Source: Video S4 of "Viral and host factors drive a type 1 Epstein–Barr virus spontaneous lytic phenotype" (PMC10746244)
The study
The authors examine EBV strains in new cell lines from Kenyan children's endemic Burkitt lymphoma tumours. They ask how the virus switches between latency and its lytic (productive) cycle. BL720 is one of these human B-cell lines, infected with a type 1 strain; some of its cells display gp350, a viral surface glycoprotein used as a lytic marker, without any inducing drug.

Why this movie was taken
BL720 cells were stained with an anti-gp350 antibody, sorted by flow cytometry into gp350-positive and gp350-negative populations, and returned to culture. This file shows the gp350-positive population; companion files show more positive cells and one negative sample. Cells settled into the wells of a silicone microcell array (described as 250 µm) in a glass-bottom dish, and each field is centred on one square well. Single greyscale view, apparently transmitted light; no fluorescent marker is shown. Images every 30 min for 96 h (193 frames). No clock or scale bar.

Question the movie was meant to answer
What becomes of individual gp350-positive cells over four days in culture, including whether they divide or die?

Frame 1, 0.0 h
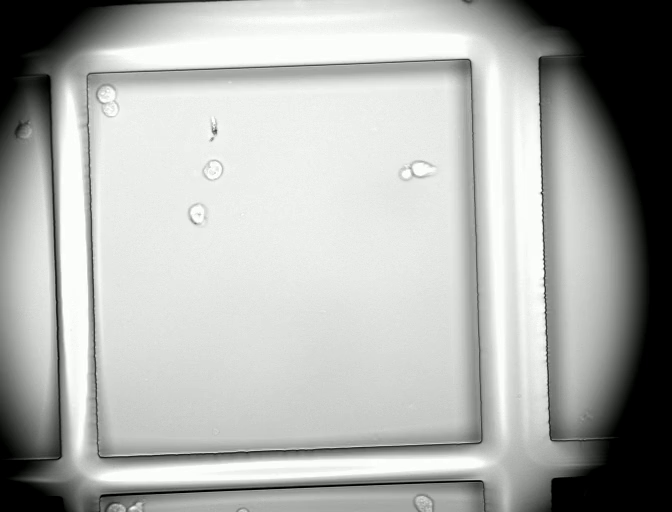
These are Burkitt lymphoma B cells, which grow in suspension and carry EBV mostly in latency, when the viral genome persists as an episome that is copied and passed on as the cell divides. In other EBV-positive lines, the viral switch proteins Zta and Rta start the lytic cycle. Viral DNA is then amplified and late genes are expressed, including gp350, the envelope glycoprotein that binds CD21 on B cells. Full lytic replication usually blocks host division and ends in death, so a gp350-positive cell might be expected to die. Surface gp350 could, however, also mark an abortive cycle, or virus bound from outside. Following single cells for four days tests whether this state is terminal or still allows proliferation.

About six sorted cells have settled in the well, sparse enough to trace individually. Most are round, about 12–14 µm across if the well is 250 µm wide, with distinct outlines and granular interiors, so their membranes are probably intact. Two touch in one corner; they could be recent daughters or chance neighbours. Near the opposite wall, a bright cell tapers to a point beside a smaller round body, suggesting a polarised, motile cell, although blebbing is possible. Without a fluorescent marker, the frame cannot show gp350 or lytic stage.

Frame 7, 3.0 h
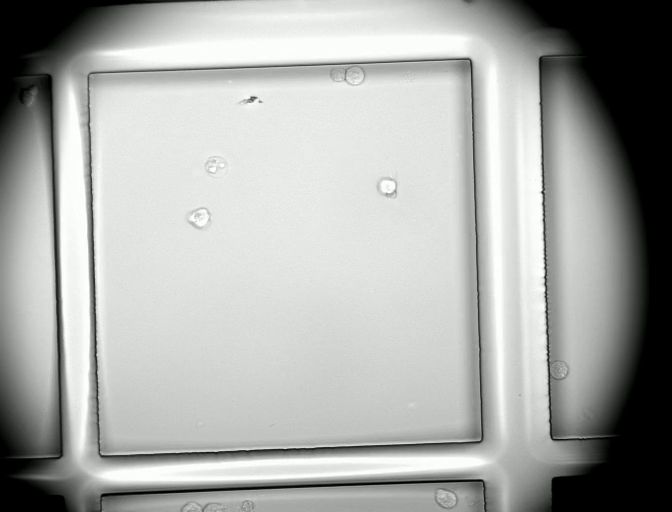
The sorted cells are metabolically active and differ in behaviour: some migrate, others stay put. The tapered cell near the far wall has probably made a circuit of the well, along the top wall, down the opposite side, across the bottom and back, at roughly 1.5–4 µm/min for most steps if I have linked positions correctly. The step between 0.5 and 1 h needs at least 6 µm/min, so that link is the least certain. Its changing shape, with lobes and trailing bulges, fits amoeboid crawling, in which actin pushes the front and myosin contracts the rear. That favours motility over the blebbing considered earlier.

The corner pair stays together as it travels along the wall. One member remains round while its partner repeatedly elongates ahead of it, so the partner may be towing it; by 3 h the partner has probably rounded up too, as the larger of the two.

Of the two stationary cells, one keeps changing shape without going anywhere. The other, round one now has bright, vacuole-like lumps and a fainter outline. This could be early degeneration, a rearrangement before division or a focus change, so its fate is open. No division or definite death is visible yet.

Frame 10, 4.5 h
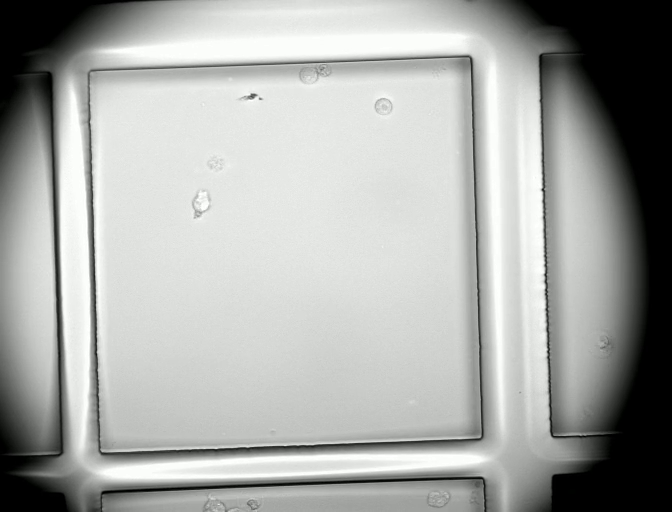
The small group is now losing cells. The stationary cell with vacuole-like lumps has probably died: its outline faded by 3.5 h, and by 4.0 h only shrunken granules remained, now a pale granular remnant. This supports the degeneration suspected earlier over preparation for division. Loss of the cell boundary suggests membrane failure, as expected in lytic death, but sorting stress or apoptosis could look similar.

The migrating cell crawled on until 3.5 h, then at 4.0 h became a rosette of rounded blebs. Blebs form where actomyosin pressure pushes out membrane detached from the cortex. By 4.5 h it is a single smooth, round cell with a central body. Apoptotic blebbing followed by osmotic rounding could explain this, but blebbing can be reversible, so whether it resumes crawling is the test.

The wall pair has stopped advancing and slips back about 20 µm, still joined. Its larger member, probably the former tower, is now a smooth sphere, while the smaller one has shrunk and become granular from 3.5 h, so it may be failing too. The other stationary cell remains bright, with a tail-like projection. No division is visible.

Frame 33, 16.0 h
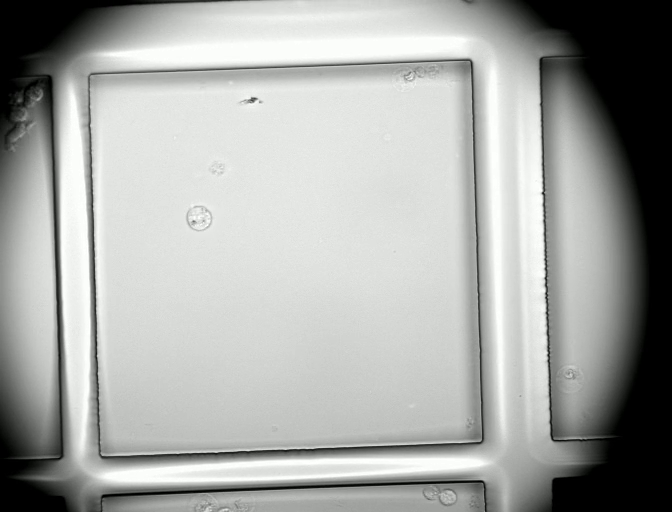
Most of the original group in the central well has now died or is dying. The former migrator never resumed crawling: its smooth sphere of 4.5 h was a cluster of small granular fragments by 5.0 h, which then drifted to the wall. There the larger member of the pair ballooned from 6.5 h, and by 7.5–8 h a pale envelope, about 18–19 µm wide against 12–13 µm before, surrounded condensed contents pushed to one side. It persists beside its shrunken partner at 16 h. Swelling with loss of contents fits membrane failure, whether after apoptosis or lytic infection.

The bright stationary cell survives longest, pushing out changing lobes until 15 h, so its cortex was still contractile. By 16 h it is a smooth sphere about 17 µm across with coarse internal granules. It may be rounding for mitosis, pausing, or swelling osmotically.

In the well below, an irregular cell rounds at 12.5 h, stays a sphere of about 15 µm until 13.5 h, and is replaced at 14.0 h by two smaller touching cells, one of which elongates at 14.5 h: very probably mitotic rounding and division. If those cells came from the same sort, gp350 positivity need not be uniformly terminal.

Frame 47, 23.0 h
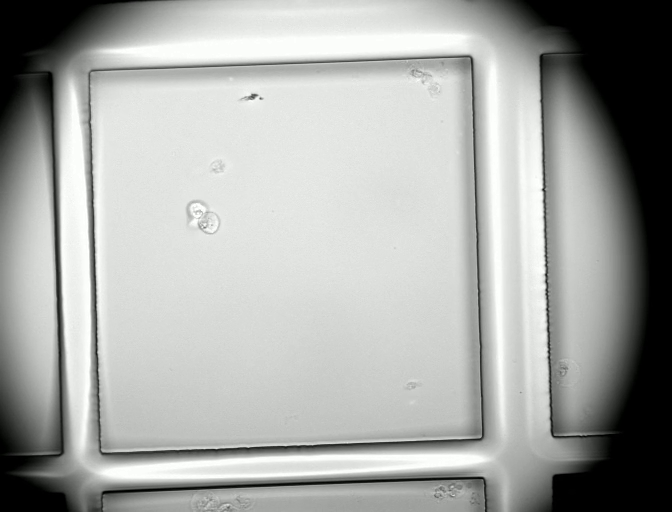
The surviving stationary cell has very probably divided, so at least one cell sorted as gp350-positive could still enter and complete mitosis. It first recovered from the 16 h rounding: by 17 h it was putting out lobes and tails, and it kept changing shape until 21 h. That rules out terminal osmotic swelling. At 21.5 and 22 h it was round again, about 18–19 µm across, and by 22.5 h two touching bodies of roughly 15 µm replaced it, about what equal partition of its volume would give. Mitotic rounding followed by cytokinesis within about an hour fits; continued activity of both would confirm it. Possibly this cell never progressed to full lytic replication, or carried gp350 bound from outside.

The cluster by the top wall remains granular debris, with no sign of recovery. In the well below, both presumed daughters have died where they lay: vacuoles appeared by 16.5–17 h, one was a granular remnant by about 18 h and the other by 21 h. The several small bodies now seen are their collapsed, vacuolated contents and not a further division. Death within about seven hours of birth means that mitosis here does not guarantee survival.

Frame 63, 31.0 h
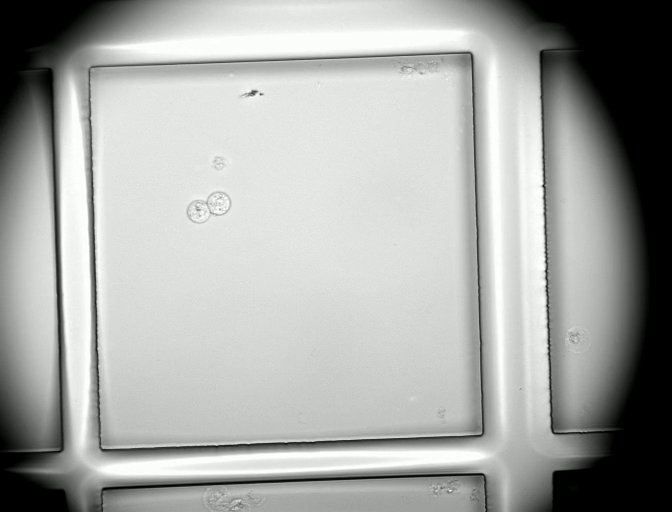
Both presumed daughters stayed active for several hours, which strengthens the case that the surviving gp350-sorted cell completed division. At 24.5 h one stretched out with irregular lobes; at 25.5–27 h one was tapered while its sister was round, and by 28.5 h an elongated cell lay beside a rounder one. Such shape changes need a working actomyosin cortex and argue against two fragments of a dying cell. They stay in contact, perhaps through adhesion or a lingering midbody bridge, which cannot be resolved here.

By 31 h both are smooth spheres about 15–16 µm across, with visible internal granules. Growth since division could explain their size, but paired rounding after only about 8 h is early for another mitosis. A pause in protrusion or osmotic swelling is likelier. The parent recovered from similar rounding at 16 h, so this is not yet death.

The granular remnant in the far lower corner shifts back and forth, as passive drift would produce. The other remnants show no recovery.

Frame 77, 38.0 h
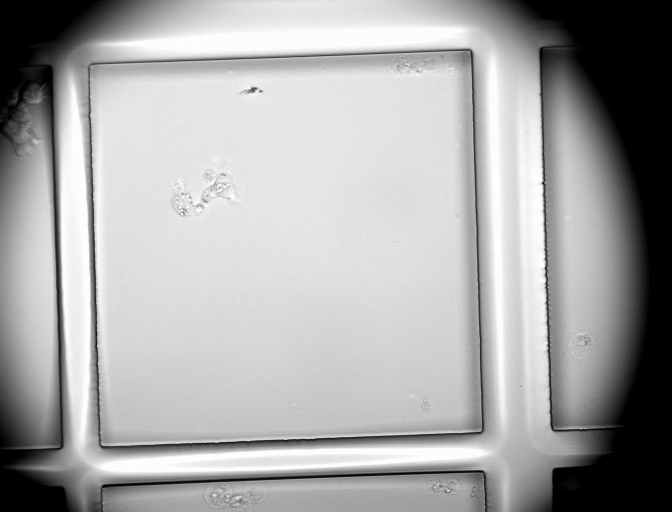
The two daughters are still alive and contractile for most of this interval, so the rounding at 31 h was a reversible pause, neither mitosis nor terminal swelling. By 32 h one had put out lobes beside its round sister; both were smooth again at 34.5 h, then one sent out pointed projections at 35.5 h and both were irregular by 37 h. This alternation suggests actomyosin switching between protrusion and cortical rounding, and no third cell has appeared.

At 38 h both are stretched to roughly 25–30 µm, with ragged, lobed edges, coarse granules and a narrow link where they meet. Vigorous protrusion would fit, but so would the start of blebbing and collapse; renewed rounding would favour survival.

The daughters have also caught the old cell remnant, which had not moved for about 28 h. One daughter touched it at 34 h, when it shifted about 16 µm toward her; it then stayed several micrometres off its resting place and is touched again at 38 h. Adhesion or a protrusion's grip could pull it this way.

A clump of several cells comes back into view in the well beside them from 34 h and extends further by 38 h. It may be a proliferating colony, though movement alone could bring it into view.

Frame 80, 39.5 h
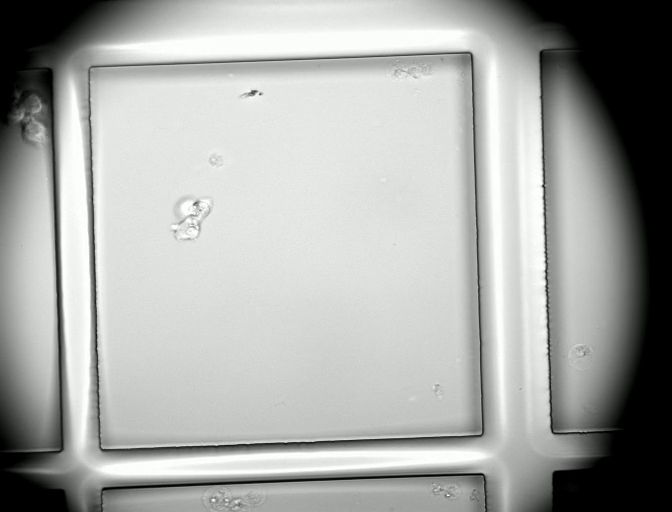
The two daughters have pulled back from their extreme stretch, so the ragged shape at 38 h was active protrusion rather than the start of collapse. At 38.5 h both were still drawn out with pointed ends and a narrow link between them. By 39 h one had become a smooth, round body beside its elongated sister, and by 39.5 h the group, which spanned about 45 µm, fits within roughly 30 µm. Actomyosin contraction probably drew the long processes in, shifting the pair some 15–20 µm away from the old remnant. As they left, the remnant moved about 10 µm back to near its original place, so the daughters had probably been pulling it against a hold on the well floor. The contact was transient but mechanical.

The group now shows a blurred, round body, a small angular one and a lower lobed one. These could be two overlapping cells at different heights, or the first sign of a third, but one frame cannot establish division.

The clump in the adjacent well retreats partly from view and then returns, so its earlier extension reflects movement and is not evidence of growth.

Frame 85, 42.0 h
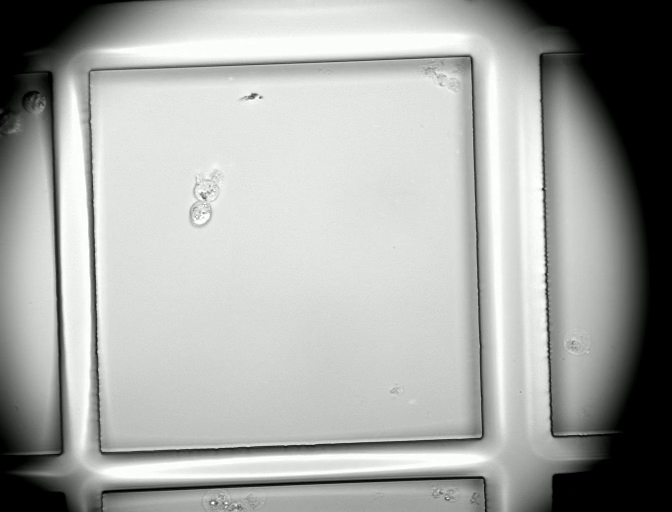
The two daughters remain alive, motile and undivided, about 19 h after their presumed division. The third body suspected at 39.5 h was probably overlap or a lobe, because only two cells are distinct from 40 h onward. They keep changing shape: one puts out a pointed tail at 40.5 h, one is stretched with a spiked end at 41.5 h, and by 42 h both have largely rounded up, about 15–17 µm across. The pair also turns repeatedly yet stays joined. A small, dark granular body lies at the junction at 41 and 41.5 h, and might be a midbody remnant or trapped debris.

By 42 h the upper daughter, still bearing short projections, touches the old cell remnant again. The remnant has shifted some 7–9 µm toward it since 41 h, as it did when first caught at 34 h. Repeated displacement on contact favours protrusions gripping and pulling it over drift; engulfment is not visible. The other remnants move without showing recovery.

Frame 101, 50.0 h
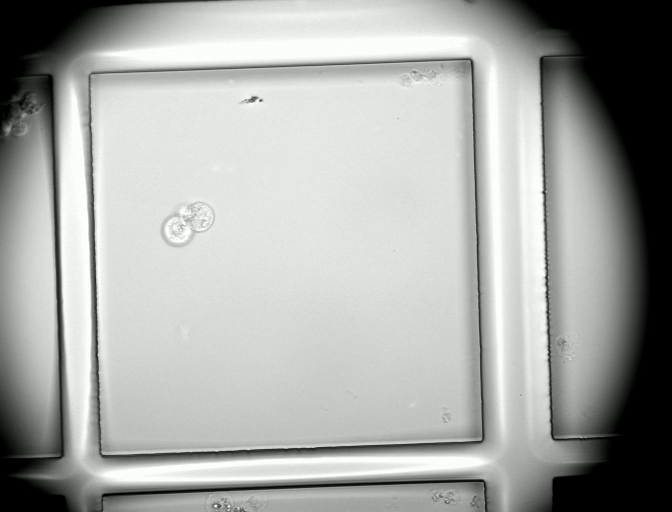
The two daughters stay alive and undivided, but they stop crawling and swell into large, smooth spheres, about 27 h after their presumed division. At 43.5 and 44.5 h they were still protruding, one with a spiked, drawn-out body beside its rounder sister. They kept ragged fringes and spikes at 46 h, one sister was smooth by 47.5 h, and both were round from 48 h.

A fully rounded daughter measured about 16–17 µm at 45.5 h, whereas both measure 19–20 µm from 48 h. If they are spheres, volume rose by half or more within about two hours, mostly between 46.5 and 48 h. Growth through interphase would be slower, and the thin fringes drawn in hold little volume, so a regulated or osmotic water gain, or flattening onto the floor, is likelier. Mitotic rounding remains possible, since the parent rounded before dividing; two bodies replacing either cell would decide it.

The old remnant leaves its resting place between 43 and 43.5 h and travels with the pair, sitting at their junction, so it has been picked up and now adheres. The lower-corner remnant drifts without recovering.

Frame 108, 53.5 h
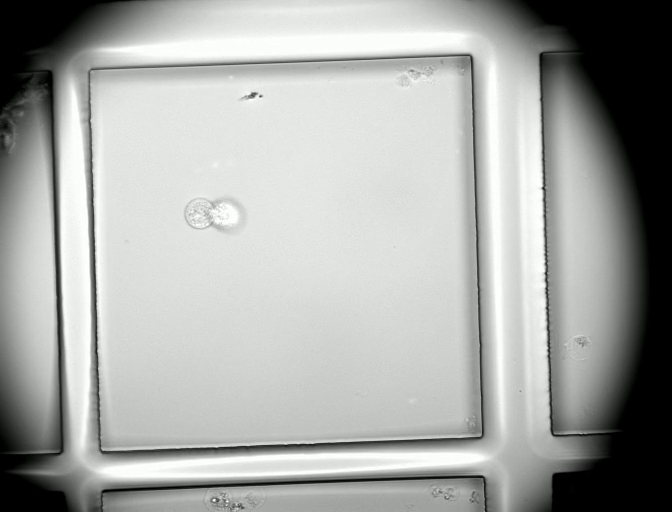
Neither daughter divides in this interval, and they now behave differently: one stays in place while its sister swings around it. The anchored cell remains a smooth, granular sphere about 20 µm across, with a thin outline and no visible protrusions. Its sister lies below it until 51 h, beside it at 52 h, above it at 52.5 h, and on opposite sides at 53 and 53.5 h. This suggests a flexible attachment, through adhesion or a persisting bridge. The sister may be crawling, and its briefly tapered outline at 53 h fits that, but currents that shift the debris could also swing it. Its bright, blurred look probably means it sits higher than its sister.

Rounding has now lasted about five hours without further enlargement, so ordinary mitosis, usually about an hour in cultured cells, is less likely than I suggested at 50 h. Mitotic arrest, osmotic swelling or another long pause remain possible. The anchored cell's lack of protrusions makes decline a concern, though its boundary still appears intact.

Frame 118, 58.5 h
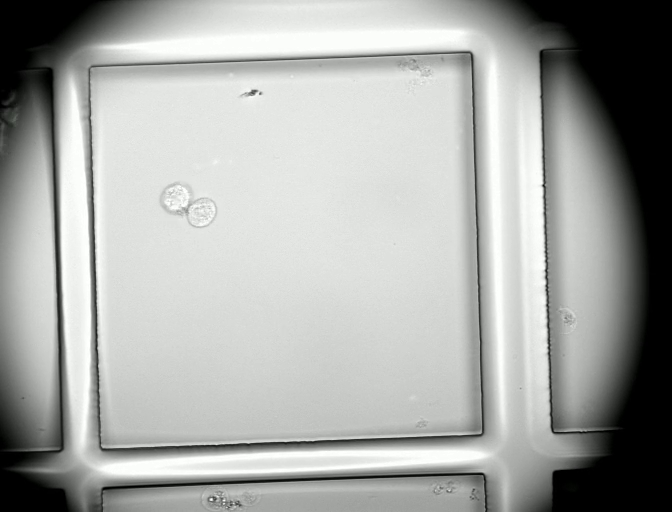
Both daughters remain whole, attached and undivided, about 36 h after their presumed birth. They have stayed mostly rounded for some ten hours, too long for ordinary mitosis. They are still about 19–21 µm across, so the enlargement of 46.5–48 h was a single step followed by a plateau, and progressive osmotic swelling looks less likely. They have stopped both dividing and migrating, which fits a cell-cycle arrest; in an inducible EBV-positive Burkitt line, lytic entry reduces the fraction of cells in S phase (PMC11195279), but nothing here reports lytic stage.

One sister apparently lies over the other at 54.5 h, leaving a single bright body, and by 55 h both are level with intact outlines. The pair keeps turning afterwards, so the anchoring suggested at 53.5 h was temporary. A small granular body stays at their junction, supporting adhesion of the old remnant. Slightly uneven outlines at 55 h and an oval sister at 57 h hint at residual contractility, but crawling is not established: the lower-corner debris also travels tens of micrometres, so currents may move the pair.

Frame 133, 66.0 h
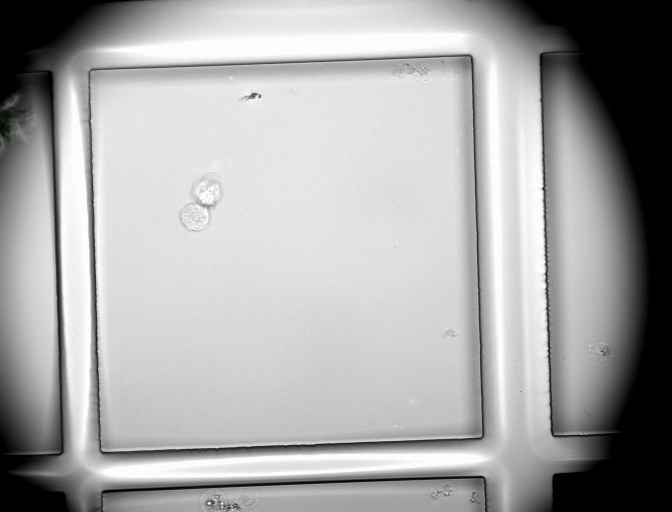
The two sisters are still attached and undivided about 43 h after their presumed birth, but one is now failing. Its contents clump by 62.5–63 h, and at 63.5 h its outline is angular, with a clear margin around a dense core. Clear bulges then appear at its surface from 64 h and by 65.5–66 h a pale, rounded cap stands out on the side away from its sister. Cytoplasm retracting and a clear bleb forming where membrane lifts off the cortex would fit early apoptosis or lytic death. The adherent remnant is visible separately, at the sisters' junction, so the cap belongs to the cell itself; its collapse or recovery will decide. Its sister keeps an intact outline, evenly granular interior and a diameter near 19–20 µm, so the pair's fates may be separating.

The pair keeps turning, but the lower-corner debris drifts some 60 µm along the wall, so this motion need not be crawling. In the adjacent well, the clump is more exposed with ragged projections; this fits living cells, but not yet proliferation.

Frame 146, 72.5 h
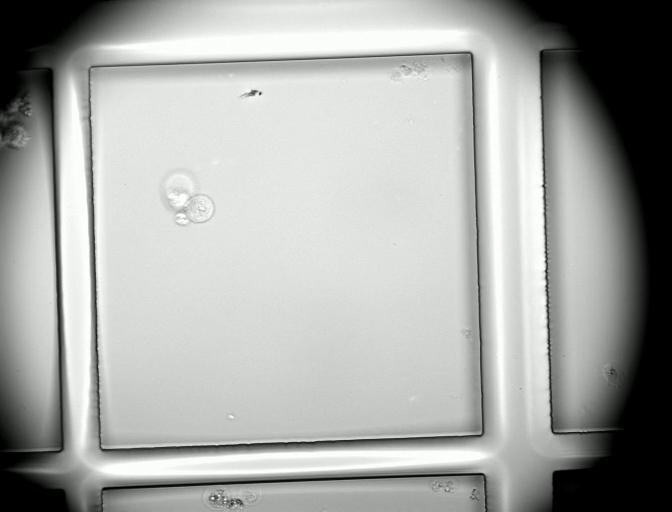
One daughter has now almost certainly died: the pale cap seen at 66 h grew into a fluid-filled balloon and never retracted. At 67–68 h a clear, smooth bleb about 14–16 µm wide bulged beside the shrunken granular contents. By 71–72 h one rounded envelope, about 22–23 µm across, surrounds a granular clump pressed to one side, and it persists at 72.5 h, blurred as if sitting higher. Failure of ion and volume control probably let water in as the membrane detached from its cortex. Necrosis, late apoptosis or lytic-cycle death could all end this way; in other cells, caspase-3 can turn apoptosis into lytic death by cleaving the pore-forming protein DFNA5, also called gasdermin E (PMC5216131).

Its sister remains a sharply outlined, granular sphere, about 19 µm across, still undivided some 50 h after its presumed birth. The two fates have therefore separated: one gp350-sorted cell very probably divided, yet its progeny are not all surviving. The sister shows no clear motility of its own.

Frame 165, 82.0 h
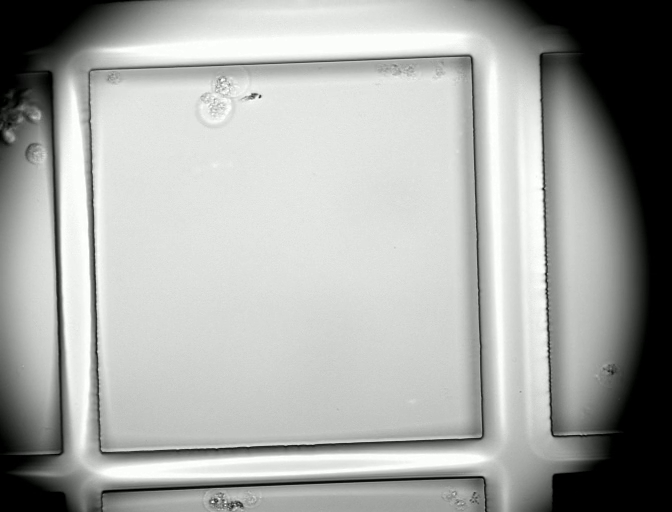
The remaining daughter now seems to be following its sister toward death, so the line from the cell that very probably divided may be ending about 59 h after that division. It was still an evenly granular sphere at 76 h, but at 77 h its contents had drawn to one side, leaving a clear zone beneath the membrane. At 79.5–80 h its outline bulged into uneven lobes, much as its sister's had at 63.5–64.5 h, and by 82 h a pale, rounder envelope about 23 µm across, up from 19–20 µm, surrounds a condensed granular mass. Water entry with cytoplasm pulling away from the membrane would explain this, although blur from sitting higher could exaggerate the rim. The lobes look like blebs and not crawling protrusions, and no division is visible.

The dead daughter's balloon thins to a faint ghost around its granules, as expected once soluble contents leak out. The attached group reaches the top wall between 79.5 and 82 h while the loose far-wall remnant also moves that way, so drift probably carries both.

In the adjacent well, one round, granular cell lies apart from the clump at 82 h; detachment or entry into view is as plausible as division.

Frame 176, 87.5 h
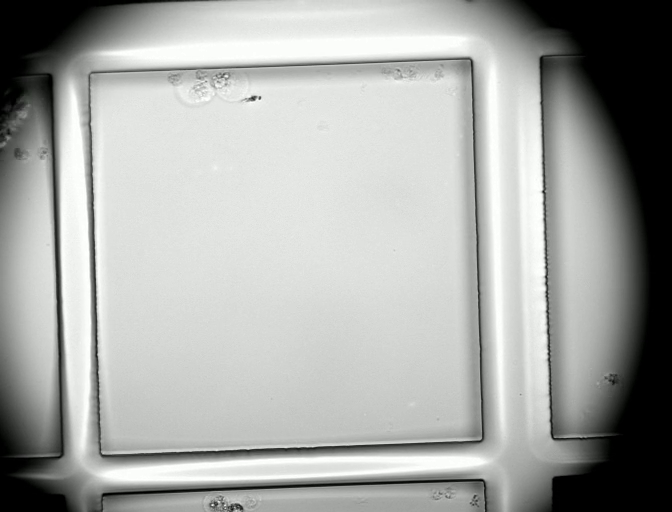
The second daughter has now almost certainly died, which would end the line that began with the probable division near 22.5 h; no visibly viable cell remains in the central well. Its envelope has widened slightly to about 25–26 µm and lost its bright rim, leaving a thin, pale balloon around a granular clump roughly 15 µm across. The change is gradual and never reverses, as expected when a cell can no longer regulate its volume and its soluble contents escape. It now resembles its sister's ghost, so blur alone no longer explains the rim. Both daughters thus seem to die by similar swelling, about 13 h apart. That could reflect an inherited lytic or damaged state, or simply poor survival of isolated cells.

A second loose remnant, distinct from the one that drifted up the far wall, comes along the top wall from the opposite corner, mostly between 83 and 85 h, and lodges against the nearly stationary pair, consistent with drift and sticking.

In the adjacent well, two small granular bodies, about 6–9 µm, lie beside the clump at 87.5 h. They look more like dying fragments than daughters, but their origin is unseen.

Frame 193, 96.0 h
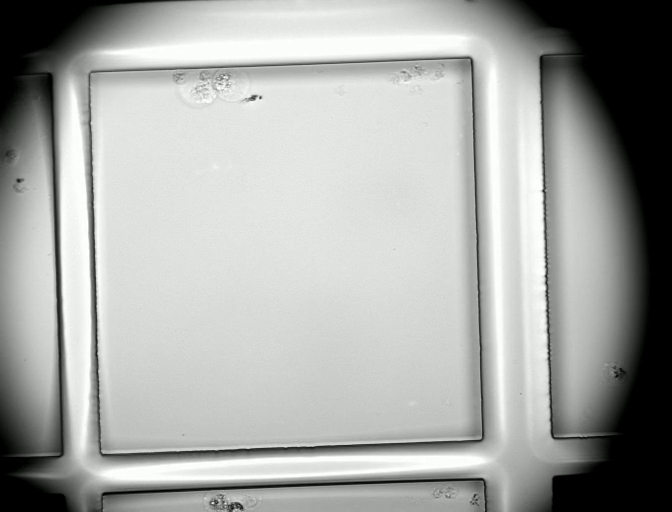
The central well's population has reached its end point: no cell there shows signs of life, and neither daughter recovers during the last 8.5 h. Their pale envelopes stay about 24–27 µm across, each around an unmoving granular clump. With no further swelling, protrusion or movement, they look like inert ghosts, probably with leaky membranes that can no longer hold an osmotic gradient. The debris along the same wall only shifts and loosens.

In the adjacent well, the clump still changes shape until about 94 h, so some of its cells are probably alive; a smooth round cell appears beside it at 92 h but cannot be followed. By 96 h the clump has left view, leaving two small granular bodies that have not grown, so proliferation there remains unproven.

Of about six founders, then, one very probably divided once, and no visibly viable descendant remains. The gp350-positive state did not strictly block mitosis here, but no lasting lineage followed in this well. Without a lytic reporter, viral lysis cannot be separated from sorting damage or isolation, and ballooning alone is no sign of lytic infection, because cells in the companion gp350-negative field die with the same form.

